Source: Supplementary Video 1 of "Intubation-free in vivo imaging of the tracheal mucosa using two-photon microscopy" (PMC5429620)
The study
The authors image the tracheal wall of living, anaesthetised, spontaneously breathing mice by two-photon microscopy. The trachea is exposed by microsurgery and viewed through a custom imaging window. They compare a setup that holds the trachea gently from the sides, without a tube inside it, with an older setup that uses an intubation cannula.

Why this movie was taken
It is the intubation-free recording from a CAG-ECFP mouse, used in the comparison of the two setups. ECFP (cyan) is expressed ubiquitously, so it labels cells in general and not one cell type. TRITC-dextran (155 kDa, red) was injected intravenously before imaging to label the blood plasma. Three panels show the same field: left, ECFP; middle, dextran; right, merge. The clock is h:mm:ss and runs from 0:00:00 to 0:59:30; 120 frames, so about 30 s apart. Scale bar 100 µm.

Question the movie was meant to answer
Over about an hour of imaging without a tube, what happens to the dextran inside and outside the vessels, and how do cells in and around the vessels behave?

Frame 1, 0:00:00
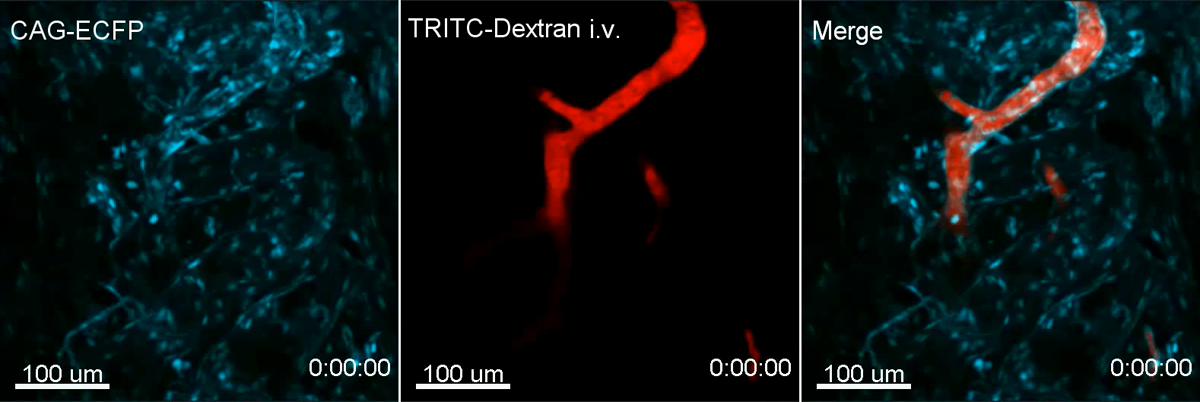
The tracheal mucosa depends on small vessels that feed its tissue, return fluid to the circulation and let leukocytes enter when needed. Their endothelium normally keeps large plasma molecules inside. The 155 kDa dextran therefore tests this barrier: in other inflamed airways, gaps open between endothelial cells, mainly in postcapillary venules, and let plasma tracers leak out, while leukocytes adhere to the wall and migrate through it. The next hour tests whether a gently held, unintubated trachea stays free of such a response.

At the start, the barrier looks intact. Dextran fills a branching vessel roughly 22–30 µm wide, probably a venule given its calibre and irregular course, with sharp edges and no detectable tracer in the surrounding stroma. The dim lower branches and isolated segments keep vessel-like outlines, so they are probably vessels passing out of the imaged depth rather than leaks.

ECFP-expressing cells line the large vessel, presumably endothelial and mural cells. Elongated cells and fine processes in the stroma are probably fibroblasts and other resident cells, and compact, rounded ones may be leukocytes, but a ubiquitous reporter cannot identify them. One frame cannot show whether cells overlying the lumen are adherent or crawling, or how fast blood flows.

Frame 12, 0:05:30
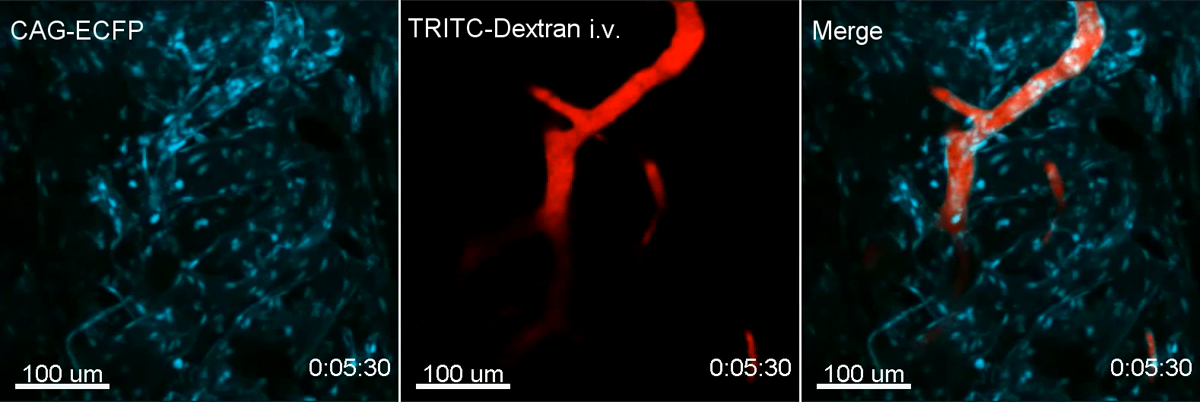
The endothelium is still holding the 155 kDa tracer after five and a half minutes: dextran stays sharply bounded in the main vessel, whose calibre is essentially unchanged, and no haze builds up in the stroma. Inflamed venules in other tissues can leak within minutes, so the surgery and lateral holding have not visibly opened this barrier so far.

The dim lower branches become clearer, and a fine spur appears just below the branch point by about 2 minutes and persists. It stays narrow rather than spreading, so it is more likely a small side vessel than a leak. The ECFP-expressing cells around the vessel also change in pattern, which points to a slight shift in imaging depth and supports the earlier reading of the branches.

Small dark patches in the lumen change between frames, probably blood cells excluding the plasma tracer. A bright, compact cell at the vessel's lower end stays put; it could be an adherent leukocyte or a resident perivascular cell.

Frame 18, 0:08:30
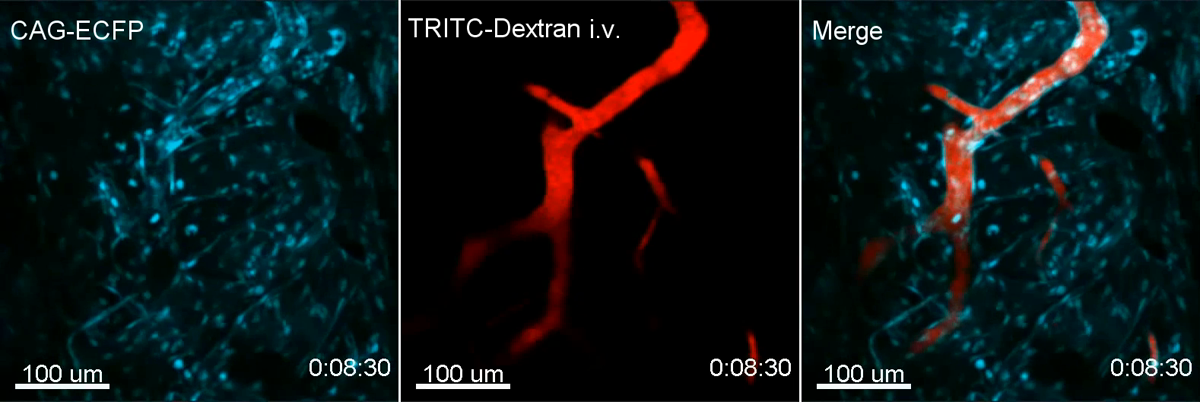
The endothelium still retains the tracer. Over these three minutes dextran brightens steadily in the two lower branches, but it stays within tapered, vessel-shaped outlines, and the stroma between them remains dark. Leaking plasma would be expected to spread outward from the wall as a haze.

The branches are probably coming into the imaged depth as the tissue slowly shifts. The small vessel to the side also shows more of its thin lower segment and a short stub at its bend, while long ECFP-expressing processes become clearer along the main vessel and in the stroma. Better perfusion of the branches could add to the dextran signal, but would not by itself explain the changed cell pattern. The main vessel keeps its calibre, so there is no sign of marked dilation or constriction there.

The compact cell at the vessel's lower end has now held its place for another three minutes, which fits a firmly adherent leukocyte or a resident perivascular cell. One cell in the stroma between the main and the small vessel does move: it stretches into two lobes at about 6:00, rounds up again and shifts about 8 µm toward the main vessel, while a round cell beside that vessel hardly moves. It probably crawls through the matrix, as tissue leukocytes do, although a change in optical slice could exaggerate the shift.

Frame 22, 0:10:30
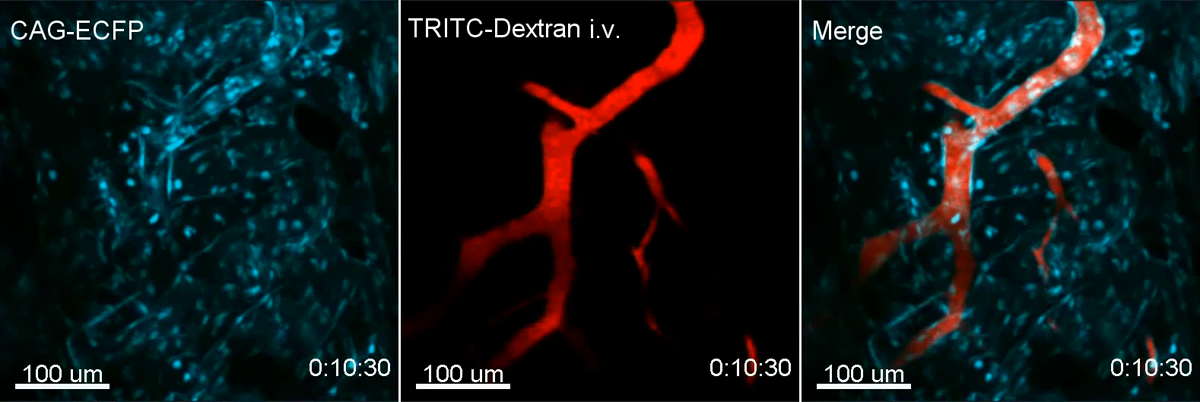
The tracheal vessels still hold the large dextran, and a finer part of the network is coming into view: a capillary-sized vessel, roughly 10 µm or less across, beside the main one. Its thin segment extends past a bend, the stub noted earlier lengthens into a side branch, and a separate piece appears further down before a faint trace reaches toward it.

Vessel sprouting takes hours to days, and newly opened flow should fill a capillary within seconds, probably from one end. Patchy, gradual appearance over two minutes therefore fits continued slow depth drift better, although a change in perfusion cannot be excluded. The two lower branches also keep brightening, and the left one now joins the main vessel continuously.

Even these thin-walled vessels show no dextran halo, so the barrier looks intact here too. The main vessel keeps its calibre, and the compact cell at its lower end remains in place, with no clear crawling.

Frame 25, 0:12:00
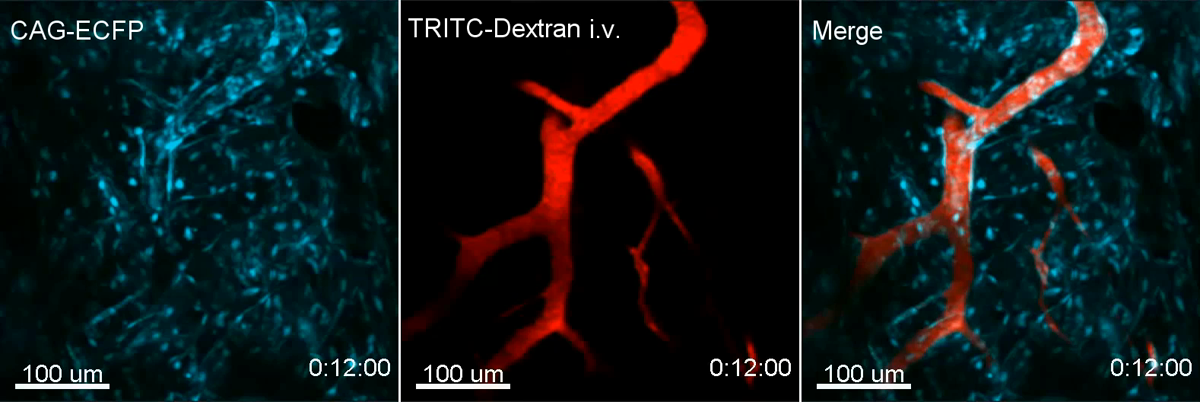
The microvessels now show up as a connected network, and their endothelium still keeps the large dextran inside. The isolated capillary piece noted earlier joins the segment above it, first through a faint bridge at 11:00 and then as a continuous thin vessel by 11:30, while the side branch at the upper bend lengthens. At the lower end of the main vessel, a second arm of the fork brightens from a trace into a clear branch.

The ECFP-expressing cells change over the same interval: long processes near the lower vessel fade while other cells in the stroma sharpen. Continued depth drift explains both changes better than vessel growth, although changing capillary flow could contribute.

The compact cell on the main vessel stays bright and in place at 12:00, only about a tenth dimmer than at 8:30, so it has now held one spot for twelve minutes. That favours a resident wall cell or a firmly adherent leukocyte over a crawling one. The stroma remains free of dextran and the main vessel keeps its calibre, so there is still no sign of an inflammatory leak.

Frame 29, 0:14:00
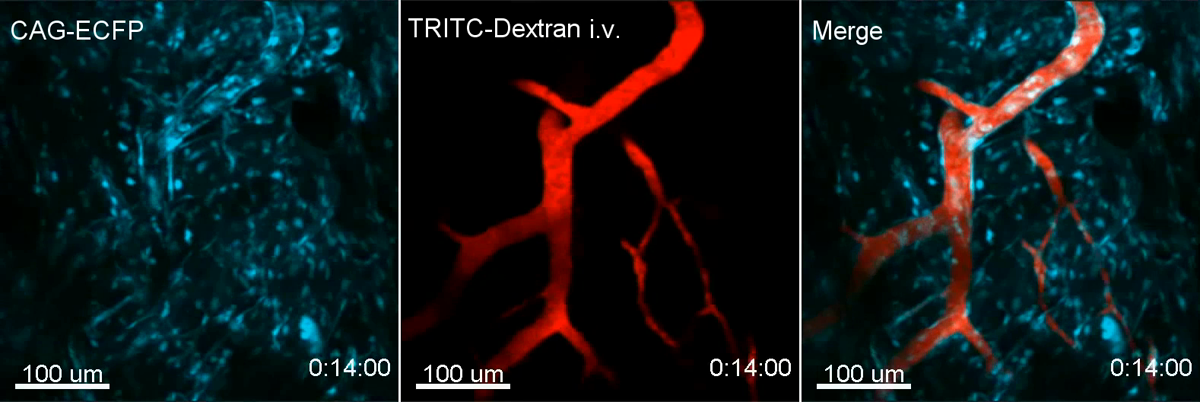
The capillary network keeps its plasma tracer inside while more of its layout comes into view. A short forked piece of vessel appears at 12:30 near the far end of the outer branch, brightens over the next minute, and by 13:30 links to the branch above as one thin, continuous capillary. Dextran appeared at the distal piece before the gap closed, so this is not a simple filling front from the upstream segment. Slow depth drift explains it best, though uneven flow could add to it.

Beside that fork, an ECFP-expressing body roughly 20 by 40 µm brightens in place. It is large for a single leukocyte and may be a cell cluster or part of a gland, probably entering the imaged depth rather than migrating in. The compact cell on the main vessel, fixed since the start, is still bright at 12:30 and gone by 13:00. So abrupt a loss could be detachment into the blood, but neighbouring cells change as well, so it may have left the imaged depth. Compact cells just beside the wall hold position, with no clear crawling.

The main vessel keeps its calibre and no dextran halo forms, even around the new fork.

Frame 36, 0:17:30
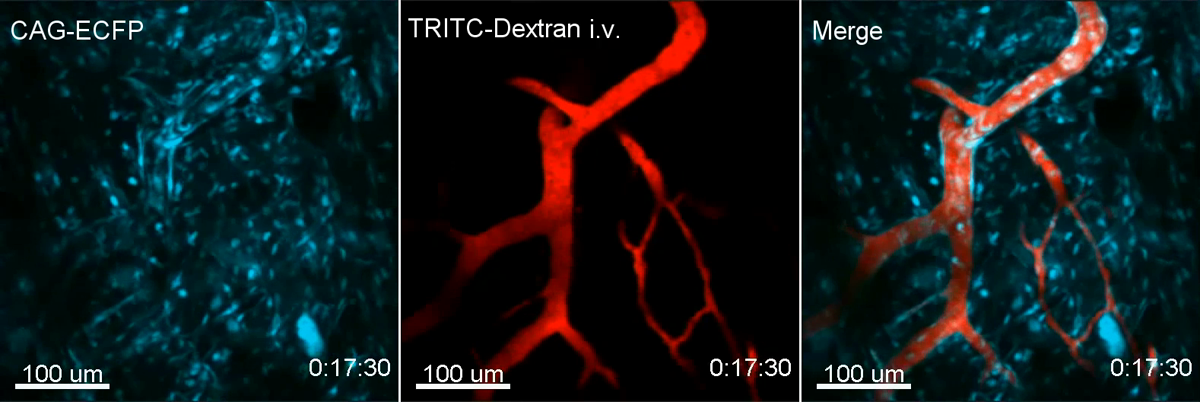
The capillaries now prove to be an interconnected loop, which gives blood alternative routes through this patch of mucosa, and their walls still hold the tracer. The inner branch's lower end lengthens by 14:30, when a faint link already reaches toward the outer branch's fork. The link bridges the gap by 15:00, is clearly continuous by 16:00 and brightens further by 17:30. It emerged between two already filled vessels while the side branch at the bend and the large ECFP-expressing body also became clearer, so depth drift remains likelier than growth; a change in flow could contribute.

A compact ECFP-expressing cell sits at the main vessel's lower fork at 16:00 and 16:30 but is gone by 17:00. It may be a leukocyte that paused briefly on the endothelium, though a focus shift could also remove it. Two other compact cells along the vessel stay in place from 16:00 on, without clear crawling. The main vessel's calibre is essentially unchanged and the stroma stays free of dextran, so brief contact, if that is what it was, came without visible leak.

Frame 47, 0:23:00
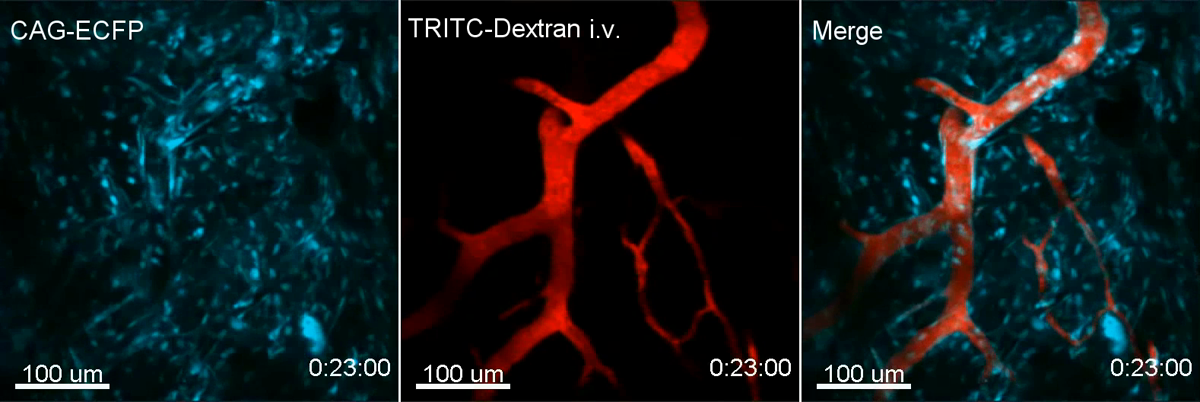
A cell, or a small cluster of blood cells, creeps through the capillary loop while the endothelium still holds the large dextran. From 21:00 a short dark gap in the plasma signal travels down the outer limb, reaching just above the lower fork by 23:00: about 65 µm in two minutes, or roughly 30 µm per minute. A body that excludes plasma and fills so narrow a lumen would do this. Red cells normally cross capillaries in seconds, so flow in this limb is probably slow or the passenger is a tightly fitting leukocyte; the gap carries no clear ECFP signal to identify it.

The inner limb thins from 22:00, and by 23:00 the merge shows gaps, although the dextran channel still traces a faint, narrow course. Meanwhile a spur on the lower left branch and a short, separate segment beside the main vessel become clearer. Depth drift or tilt still fits these changes better than loss of the capillary.

The main vessel's edges stay sharp, its calibre rises only slightly, from about 23 to 25 µm in the upper part, and the stroma stays dark. Of the two compact cells held along the main vessel, the upper stays put through 20:00, then fades, while others appear nearby by 22:00. These may be leukocytes exchanging at the wall, or cells crossing the imaged depth; none can be followed along it.

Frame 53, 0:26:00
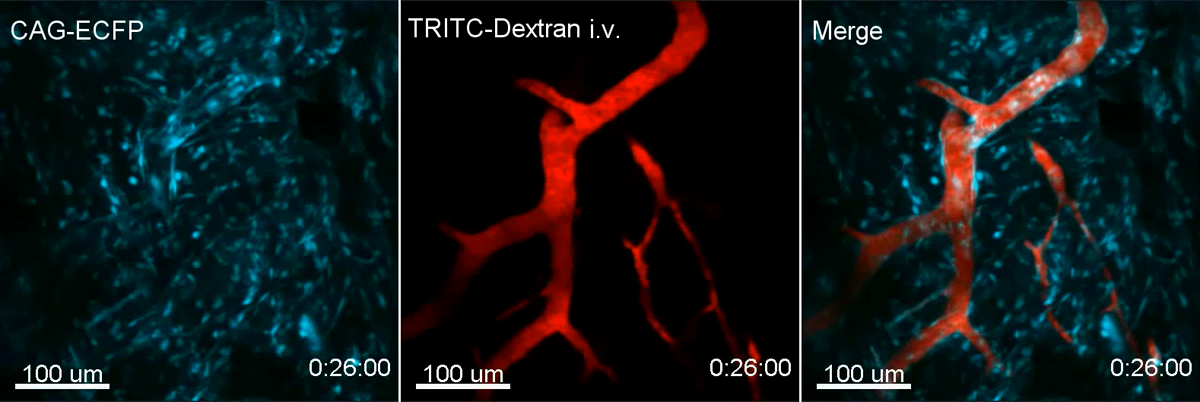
The capillaries leave view in roughly the reverse order of their arrival, while their walls still hold the dextran. The dark gap that was creeping down the outer limb reaches the lower fork by 24:00, so the limb lets a slow body through rather than staying blocked. The link closing the lower end of the loop, continuous at 23:00, thins to a faint, broken trace by 26:00, leaving the inner limb with a tapered end. The outer limb also becomes thin and beaded, and further blood cells in the narrow lumen may contribute to this. The large ECFP-expressing body beside the fork, which brightened as this region appeared, shrinks and dims alongside it. Shared fading of vessel and neighbouring tissue supports depth drift over capillary closure; reduced flow remains possible.

Over the upper main vessel, elongated ECFP-expressing cells and bright, compact spots become clearer. Some could be leukocytes at the endothelium, but wall cells entering the imaged depth would look the same, and no cell can be followed crawling or crossing the wall. The main vessel keeps its calibre, and the stroma shows no spreading dextran haze, so the barrier still looks intact at 26 minutes.

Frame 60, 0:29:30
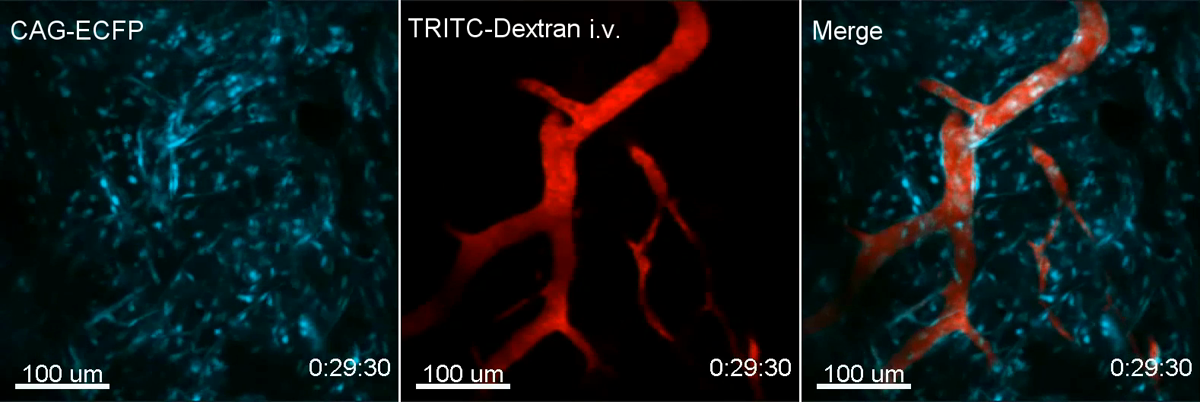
The endothelium still keeps the large dextran inside near the halfway point: the stroma shows no spreading haze after nearly half an hour of lateral holding. The main vessel, however, has slowly begun to widen, from about 23 µm at 17:30 to 26 µm in its upper part, and the ECFP-expressing cells along its two sides lie further apart too. Slight relaxation of the vessel wall would do this; flattening of the tissue or a slice nearer the vessel's midline could add to it.

A compact ECFP-expressing cell sits over the main vessel where the left branch joins. It is faint at 26:00, brightest around 28:00–28:30 and dimmer by 29:30, without changing position. It could be a leukocyte held on the endothelium or a resident wall cell crossing the imaged depth; staying in place argues against crawling. Flattened cells along the nearby wall persist and are probably endothelial or mural.

The capillaries lose signal unevenly. The outer limb keeps its upper part while its middle fades to a trace, and the start of the inner limb becomes faint and broken. Long, thin processes sharpen in the stroma meanwhile, so continued depth drift remains likeliest, though reduced plasma filling or cells in the narrow lumen could contribute.

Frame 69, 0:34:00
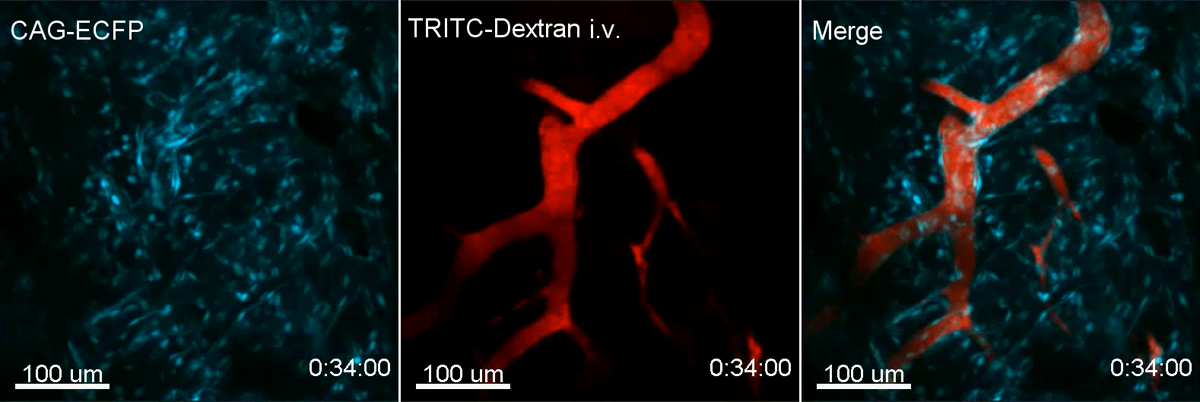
The main vessel goes on widening while its wall still holds the 155 kDa dextran. By 34:00 its upper part measures about 28 µm, against 26 µm at 29:30 and 22 µm at the start, with edges still sharp and at most a trace of signal in the stroma. Venular relaxation is the likeliest cause, since the wall cells move apart with the lumen, although a changing slice or gentle flattening cannot be excluded.

The capillary loop loses more of its signal. The outer limb's middle stretch shrinks to a broken trace by 33:00 and is almost gone by 34:00, leaving a short tapered stump, while the inner limb stays as a thin thread. Between 33:00 and 34:00 the upper side branch brightens as the lower fork dims, and the ECFP-expressing cells change pattern across the field. Such a joint change points to a small depth shift or tilt, although reduced flow in the outer limb remains possible.

The compact cell at the left-branch junction, described as dimming at 29:30, remains in place through 33:00, then weakens. Several compact cells appear beside the main vessel's wall by 34:00; they could be perivascular leukocytes, but appearing during this shift, they cannot be counted as emigrating.

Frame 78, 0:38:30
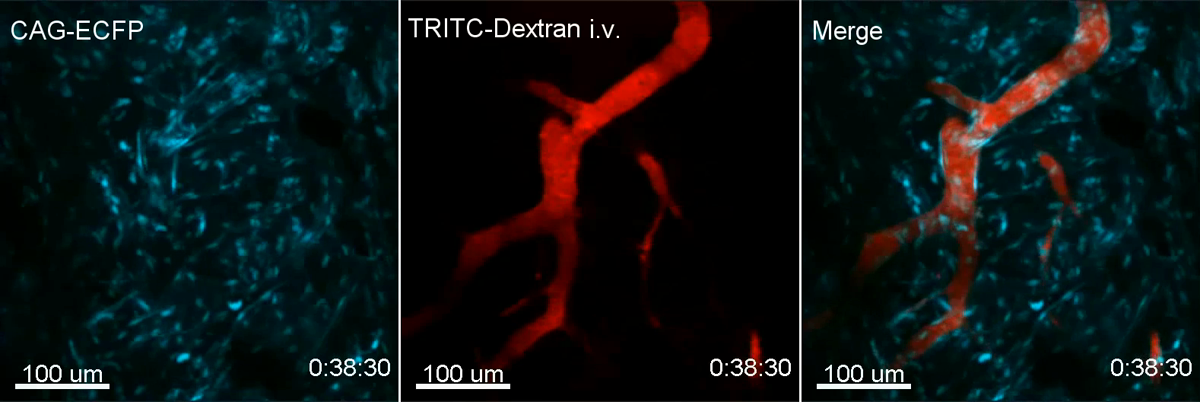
A very faint dextran signal now begins to appear outside the vessels. It is diffuse, lies mainly between the main vessel and the capillary and near the branch point, and reaches only about 1% of the lumen's brightness at 38:30. Slight outward seepage is one reading; signal from slightly out-of-focus vessels is still possible. Most tracer stays inside sharp edges, and the vessel stays at about 28 µm in its upper part.

The stromal cell between this vessel and the capillary, present since the start, reshapes again: a compact outline becomes curved by 35:00 and elongated by 36:00, shifting about 10 µm as it stretches. It then stays within about its own length. Repeated stretching and rounding without sustained travel suits a resident cell, such as a macrophage or dendritic cell, or a paused leukocyte, probing its surroundings; a different slice through it could add to the change. Other compact cells beside the wall mostly keep their places.

The upper side branch dims again by 35:00, reversing its earlier brightening. The fork's second arm fades almost completely by 38:30, and the inner capillary limb flickers, then thins to a faint thread. Depth drift still explains this best, though reduced or intermittent capillary flow remains possible.

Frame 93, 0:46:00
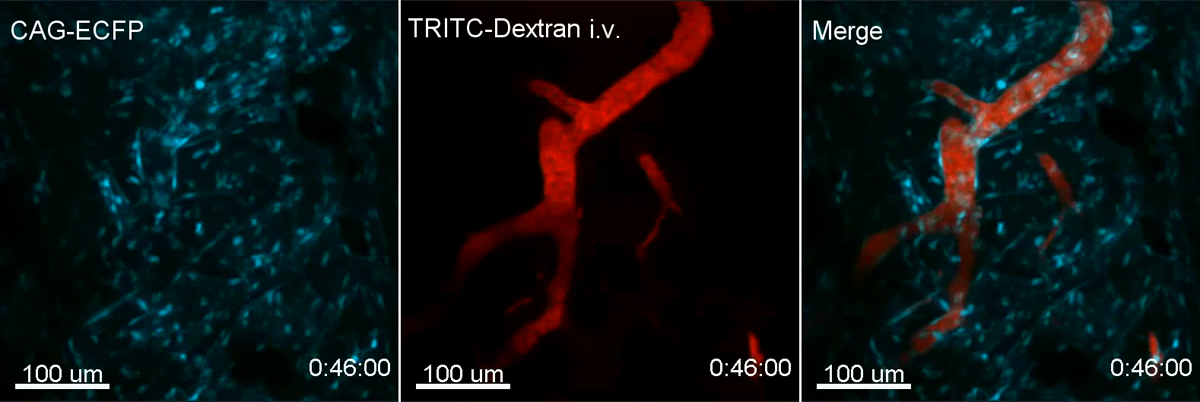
A compact ECFP-expressing cell may leave the main vessel here, and the stroma around the vessel gains a faint dextran haze. At 42:00–42:30 a small bright body lies at the lumen's edge, in the angle with the upper side branch; at 43:00 it straddles the wall, and by 43:30 a brighter, slightly elongated cell lies just outside. It moves about 10 µm in all, then rounds up and stays. Emigration of a leukocyte would give this sequence. The jump in brightness leaves another reading open: a perivascular cell that came into focus beside a wall cell.

The haze between the main vessel and the capillary reaches about 3–5% of the lumen's brightness by 46:00. It spares a round ECFP-poor patch elsewhere in the stroma, and the ECFP signal does not rise with it, so slow plasma seepage is likelier than a change in detection. The vessel's edges stay sharp, its upper width holds at about 29 µm, and no plume marks the site of the possible exit.

The stromal cell that had elongated by 36:00 is compact again by 40:00 and stays within about its own length, again like a resident or paused cell.

The inner capillary limb breaks up at 42:00, partly returns by 45:00, then thins, while its distal end is lost. Such reversals suggest small depth shifts or intermittent plasma filling, not permanent closure.

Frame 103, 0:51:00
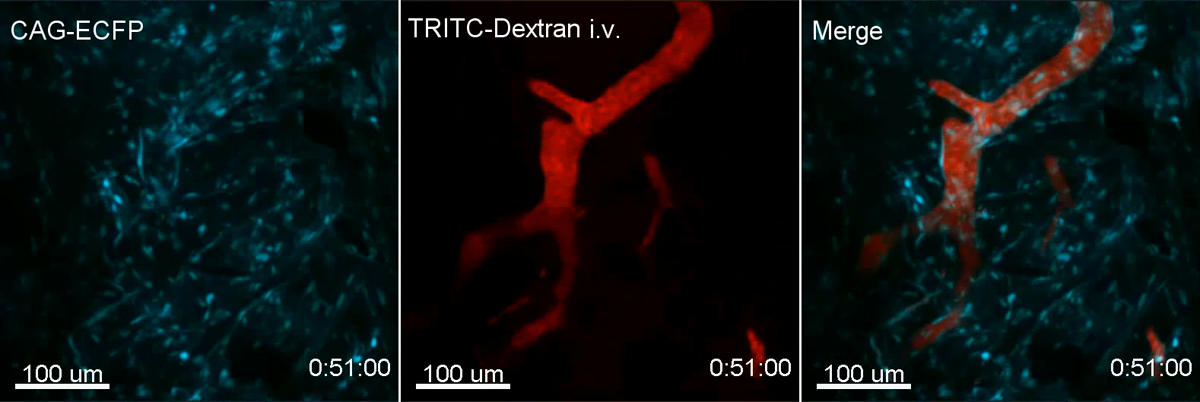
The stromal haze keeps building while the main vessel's lumen dims, so the barrier is no longer perfectly tight, though the loss stays small. By 51:00 the diffuse signal between the main vessel and the capillary is about 5% of the lumen's brightness. Lumen brightness itself has fallen by over a third from its peak near 15 minutes; clearance, bleaching and depth drift could all lower it. The vessel's edges remain sharp and its widened calibre, about 29 µm in the upper part, persists.

The bright, compact cell just outside the wall near the upper side branch stays put through 47:30, shrinks and dims by 48:30, and is gone by 49:30. No path leads away from its site, so it left the imaged depth or the depth left it; a leukocyte moving deeper after emigrating would look the same.

The upper side branch is bright at 47:30, dim from 48:30 to 50:00 and bright again by 51:00. At both peaks the outer capillary limb is narrower or dimmer, which fits small tilts of the breathing trachea, though intermittent plasma filling could contribute. The slender vessel segment between the lower branches lengthens into a beaded line as the lower fork fades, again suggesting a change in depth rather than vessel growth.

